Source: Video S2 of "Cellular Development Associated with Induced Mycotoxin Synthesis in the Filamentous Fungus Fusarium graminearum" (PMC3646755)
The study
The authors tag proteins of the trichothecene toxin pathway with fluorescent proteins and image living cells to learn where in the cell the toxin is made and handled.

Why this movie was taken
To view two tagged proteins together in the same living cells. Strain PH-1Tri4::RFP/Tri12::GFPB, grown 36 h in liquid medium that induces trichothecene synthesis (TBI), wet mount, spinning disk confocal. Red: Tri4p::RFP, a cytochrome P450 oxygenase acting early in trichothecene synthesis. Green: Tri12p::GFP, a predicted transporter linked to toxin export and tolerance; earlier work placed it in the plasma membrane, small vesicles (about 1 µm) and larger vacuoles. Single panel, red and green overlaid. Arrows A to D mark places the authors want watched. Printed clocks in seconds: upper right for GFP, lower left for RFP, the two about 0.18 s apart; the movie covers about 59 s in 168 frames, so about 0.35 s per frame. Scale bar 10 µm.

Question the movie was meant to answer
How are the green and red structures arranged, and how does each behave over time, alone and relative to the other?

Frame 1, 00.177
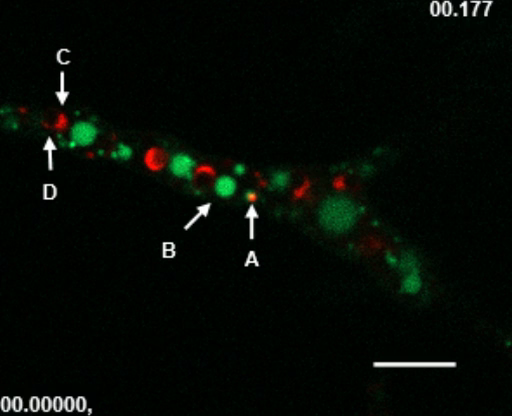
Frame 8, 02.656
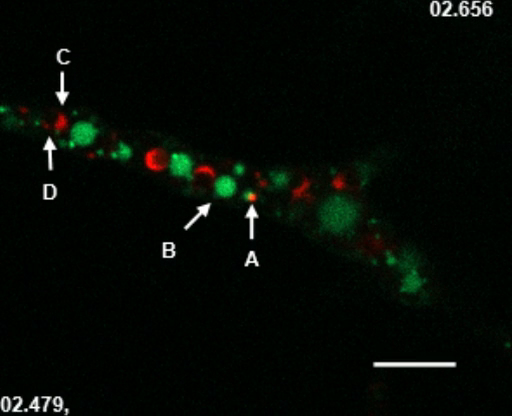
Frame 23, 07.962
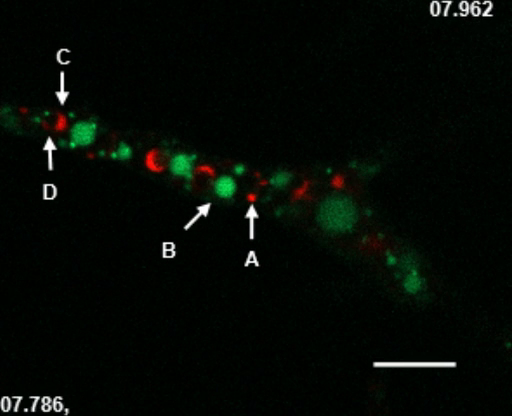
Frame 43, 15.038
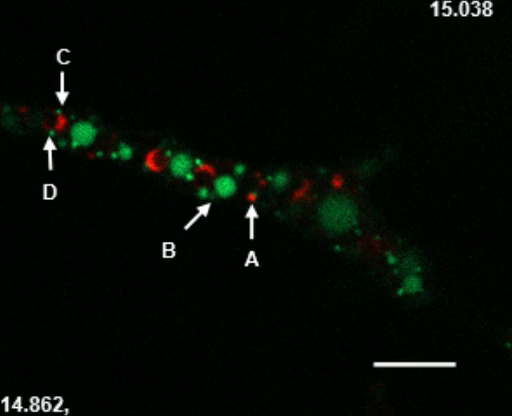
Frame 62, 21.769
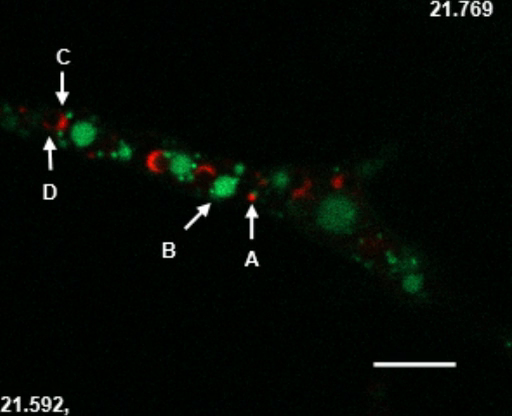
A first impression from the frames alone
One small Tri4p spot receives successive Tri12p visitors, two of them for many seconds. Seen: a Tri12p vesicle overlaps the Tri4p spot until about 6 s, then leaves quickly toward B's vacuole (nearly 2 µm in about 1 s). The spot is bare, then a dimmer Tri12p spot stays on the opposite flank from about 12 to 25 s. The Tri4p spot barely moves. Inference: a long pause, an abrupt exit and a second long stay look more like a reusable docking site than free collisions, and could be where pathway product is handed over. Toxin is not visible, and crowding in a narrow gap could also hold a vesicle.

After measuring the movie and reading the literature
Toxin-transport vesicles pause twice at one enzyme spot
In one cell of one movie, one small stationary spot of a toxin-making enzyme had two pauses by transporter-carrying vesicles beside it, of at least 6 and about 13 seconds, but vesicles elsewhere in the same cell pause just as long, so the movie does not show that the spot itself holds them.

The needed test first: if the Tri4p spot were a dock, Tri12p vesicles should stay longer or more often at Tri4p than elsewhere. In this one cell they do not clearly do so. The other needed tests (volume imaging, a contact reporter, actin inhibition) cannot be run on this movie.

The fungus makes toxin at structures carrying the enzyme Tri4p; the transporter Tri12p rides in small vesicles and sits in vacuoles. The first reader saw one Tri4p spot, beside vacuole B, receive vesicles twice. That is there: 2 stays at 1 spot in 1 cell. The spot is about 1 µm wide and its centre stays within about 0.14 µm for a minute. A vesicle overlaps it from the first frame to frame 17 (at least 6 s), leaves at about 1.8 µm/s, and a bump then appears on vacuole B. Green falls from about 100 to 20 while red stays, so bleed-through is excluded. After about 5 s bare, a dimmer vesicle sits partly overlapping the other flank for about 13 s. The reader did not mention that a faint spot appears between vacuole and Tri4p spot just before this stay, or that the second visitor also leaves toward the vacuole. Whether these are one vesicle or two cannot be told.

I tracked small Tri12p spots across the cell; both visits were recovered. Within 0.7 µm of Tri4p, 16% of the area, lie 21 of 100 dwells, and 3 of 24 dwells of 10 s or more; median dwell is 6.0 s near and far. Two long stays at one place occur at about 2-3% of matched positions, which favours the spot slightly, but this place was picked because it showed them. The reader's refutation test is largely met, although one cell with 21 nearby dwells cannot exclude docking. Video S3 has common long Tri12p pauses and Video S6 long peroxisome pauses; neither pairs Tri4p with Tri12p, so repetition is untestable.

The source paper reports the event: arrow A marks this spot, Figure 3E-H plots its overlap, and the authors infer tethering or docking, movement to the vacuole, oscillation between the two, and possible toxin transfer. Kistler and Broz (2015) say the vesicles may pause near the toxisome and move between it and the vacuole.

Left as new are the timings, the return leg at this spot, and a control that does not support site-specific docking. Contact, cause of the pauses and toxin transfer are untested. The event is real but already reported.

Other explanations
(1) Reusable tether or dock at the Tri4p spot (the authors' reading), about 25%. For: overlap of seconds, abrupt exit, second stay, fixed spot. Against: no excess or lengthening of dwells near Tri4p; of 7 segmented red objects only A had two bouts >=5 s at its centre (this centre test is unfair to large rings). Needs simultaneous two-colour volume imaging and a contact reporter: cannot be run here.
(2) Within the 70%: depth overlap or crowding. For: one plane, channels 0.18 s apart, 0.4-0.6 µm offset in visit 2. Against: both stay in focus side by side for seconds. Not excluded; needs volume imaging.
(3) Within the 70%: pauses set by actin. In Video S3, 39 of 166 dwells lay within 0.7 µm of bright Lifeact (9% of area), not corrected for bleed-through or crowding. Actin is not labelled in this movie, so untested at A.
(4) One vesicle returning rather than successive visitors: compatible with (1)-(3). Frames 31-34 fit an arrival from vacuole B, but visitor 2 is dimmer and identity is lost. Unresolved.
(5) Bleed-through, bleaching, drift or repeated frames: about 5% or less, rejected.

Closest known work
Nearest: PMC3646755 (source, opened): same event at arrow A, same docking and hand-over idea, same move to the vacuole. Next: PMC4321598 (Kistler and Broz 2015, opened): vesicles display motion between toxisome and vacuole and 'may pause in close proximity to the toxisome'; no numbers. What is left as new: dwell times, the second stay described at this spot, the return leg, and a within-cell control that does not support site-specific docking.
Others opened at passages: PMC7488471, repeats the vesicle export idea; PMC5347122, toxisomes as reorganised ER, Tri12 only in a reference; PMC10786393, PMC7814972, toxisome formation, no Tri12p dwell in passages read. Not opened, search openings only: PMC5176036, PMC4895713.

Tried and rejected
A check locked on the drawn arrow, not the spot; redone in a check. A check's crop missed the spot for the same reason; redone in a check. A check failed on a syntax error.
Measurements against docking: 0 of 70 positions on Tri4p and 0.7% of 147 positions at 0.1-0.6 µm had an occupancy bout >=13 s, against 8.9% of 994 positions over 1.5 µm away (counts permanent spots); all detections near Tri4p 12.2% against 16% of area; left half of the cell 14 of 51 dwells (27%) against 24% of area, and 9 of 31 >=5 s.
Measurements the other way: right half 7 of 49 (14%) against 8.5%, but >=5 s only 3 of 28; positions on Tri4p with two bouts and a long one 7.1% of 70 against 3.8% over 1.5 µm, but those positions include A itself.
Limits: spots hidden against vacuoles or under arrows are excluded; Tri4p rings above or below the plane are missed; some 'far' dwells may be beside dim unsegmented Tri4p; thresholds were hand-set.

